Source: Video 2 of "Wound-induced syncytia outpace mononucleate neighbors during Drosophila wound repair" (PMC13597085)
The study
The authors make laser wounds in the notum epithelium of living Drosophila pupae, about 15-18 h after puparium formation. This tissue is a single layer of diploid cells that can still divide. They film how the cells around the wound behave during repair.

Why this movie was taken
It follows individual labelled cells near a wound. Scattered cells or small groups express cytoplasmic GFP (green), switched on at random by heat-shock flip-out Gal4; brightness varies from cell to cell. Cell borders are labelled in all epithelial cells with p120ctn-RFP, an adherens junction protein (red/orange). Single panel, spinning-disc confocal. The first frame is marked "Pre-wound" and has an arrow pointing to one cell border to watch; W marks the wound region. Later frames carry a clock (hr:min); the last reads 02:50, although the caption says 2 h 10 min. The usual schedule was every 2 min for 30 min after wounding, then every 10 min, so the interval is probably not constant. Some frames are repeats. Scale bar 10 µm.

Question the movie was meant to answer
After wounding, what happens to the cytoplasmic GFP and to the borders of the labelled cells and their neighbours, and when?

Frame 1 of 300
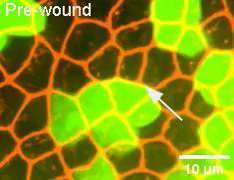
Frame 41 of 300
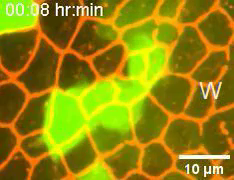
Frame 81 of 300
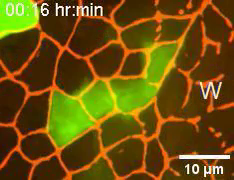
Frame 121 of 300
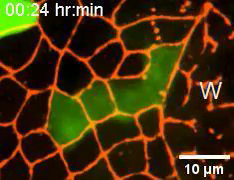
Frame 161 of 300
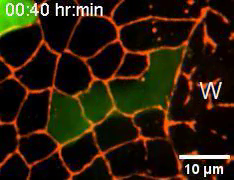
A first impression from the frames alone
GFP fills the neighbour at least 12 min before the adherens belt between the two cells opens. Seen: before wounding GFP stops at the arrowed border. At 2 min (frame 17) the cell beyond it is bright to its outline while p120ctn still marks the shared border. A gap opens only at 14-16 min (frames 75-84), and puncta remain at 24 min. Established: GFP cannot be newly made at this level in 2 min and is too large for gap junctions. Inference: lateral openings join the cytoplasms first and the apical belt is removed later, so scoring border loss would date fusion too late and miss pairs that mix but keep a belt.

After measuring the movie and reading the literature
Wounded cells mix contents before borders vanish
In the one cell pair followed here, beside a laser wound in fly skin, a green protein fills the unlabelled neighbour within 2 minutes while the junction line between the two cells lasts about 10-14 minutes longer; this is real, and it is the result the authors themselves report from this movie.

First, what could not be tested. The place where the two cells first open to each other cannot be seen, because there is no membrane marker or side view of this event. The donor's loss of green cannot be measured here, because green is clipped until about 12 min.

What can be tested is the order of events, in one pair. The cell mosaic matches before and after wounding, so the cell beyond the arrow is the one that was dark before. Its green rises from 75 to 251 by 2 min, while the next unlabelled cell rises only from 76 to 139 with the haze. The shared belt stays continuous to 12 min (weakest point 0.72-0.97), thins at 14 (0.65), is broken at 16 (0.18) and is gone apart from an end stub by 24 min; a control border survives. Once unclipped, both cells reach the same green (101 and 102). So mixing precedes belt opening in 1 of 1 pair, by about 10-14 min.

Evidence against a simple reading: focus or processing changes between 14 and 16 min, just when the gap appears; green is displaced from the outline at 4-14 min, as from a tilted cell body; and bright cells on the recipient's wound side, which dimmed by 2 min, may have supplied some early green. In two other clone movies, 2 of 2 pairs mix within 2-4 min with donor loss and a retained belt, but neither shows the belt opening. In Video 6 the belt only weakens, to 0.28-0.30; in Video 3 it measures low at 0-2 min (0.22, 0.54) though it looks continuous by eye.

The best explanation is early membrane fusion with delayed junction removal. The first reader's further step, a lateral opening, is untested. GFP's size is not decisive either, since rectal papillae share large proteins using gap junction proteins.

The observation is the paper's own stated result: the video's title, the 'lagging fusion indicator' in the Figure 1I legend, a lag above 10 min, 11 of 11 cases in the same order, and three cells that mixed without fusing. The Discussion already names a more basal start as possible. I read figure legends only, since no figure images were available. The finding is correct but belongs to the authors.

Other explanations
1. A tilted labelled cell body beneath the recipient (about 5%). For: displaced green at 4-14 min, and the paper says apical outlines do not show basal positions. Against: green fits the recipient at 2 min and again from 16 min, equalises, and the belt is lost.
2. Early green came from the bright wound-side cells touching the recipient's other border (about 15-20%). For: they dimmed by 2 min. Against: equal levels with the arrowed donor once unclipped, and in the red proxy from 2 min, though clipping weakens both. Early mixing stands, but this pair's own mixing could be later than 2 min.
3. Uptake of GFP leaked from burst cells (under 5%). For: strong haze at 2 min. Against: one cell fills selectively.
4. Transfer through junction-based channels without classical fusion (about 5% as sole route). For: rectal papillae share proteins of at least 62 kDa using gap junction proteins. Against: the border later disappears.
5. Gap produced by the focal change (under 5% for its existence; may shift onset by a frame or two).

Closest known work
Nearest: PMC13597085 (source, opened): same movie, border, order and conclusion. What differs: it leaves the site of first opening open, where the first reader infers lateral. Nothing is left as new; only that untested site.
PMC479041 (Galko and Krasnow 2004, opened at passages): larval puncture wounds give syncytia with partly degraded membranes and Fasciclin III puncta in fixed tissue; no live order of mixing against belt loss.
PMC7655102 (rectal papillae, opened at passages): large proteins shared with junctions retained, needing gap junction proteins; developmental, not wound-induced.
PMC7860123 (abstract only, not opened): adult fly wound syncytia by fusion and endoreplication.
PMC10327115 (preprint): not in the open collection.

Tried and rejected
Direct donor loss in Video 2: not measurable, clipped; red bleed-through used as a proxy agrees but may inherit the clipping. Splice or wrong cell: rejected by mosaic matching. Gap as focus artefact: rejected for existence, not for exact onset. Locating the opening in depth: not possible. Belt opening in Videos 3 and 6: looked for, not found in the frames measured.

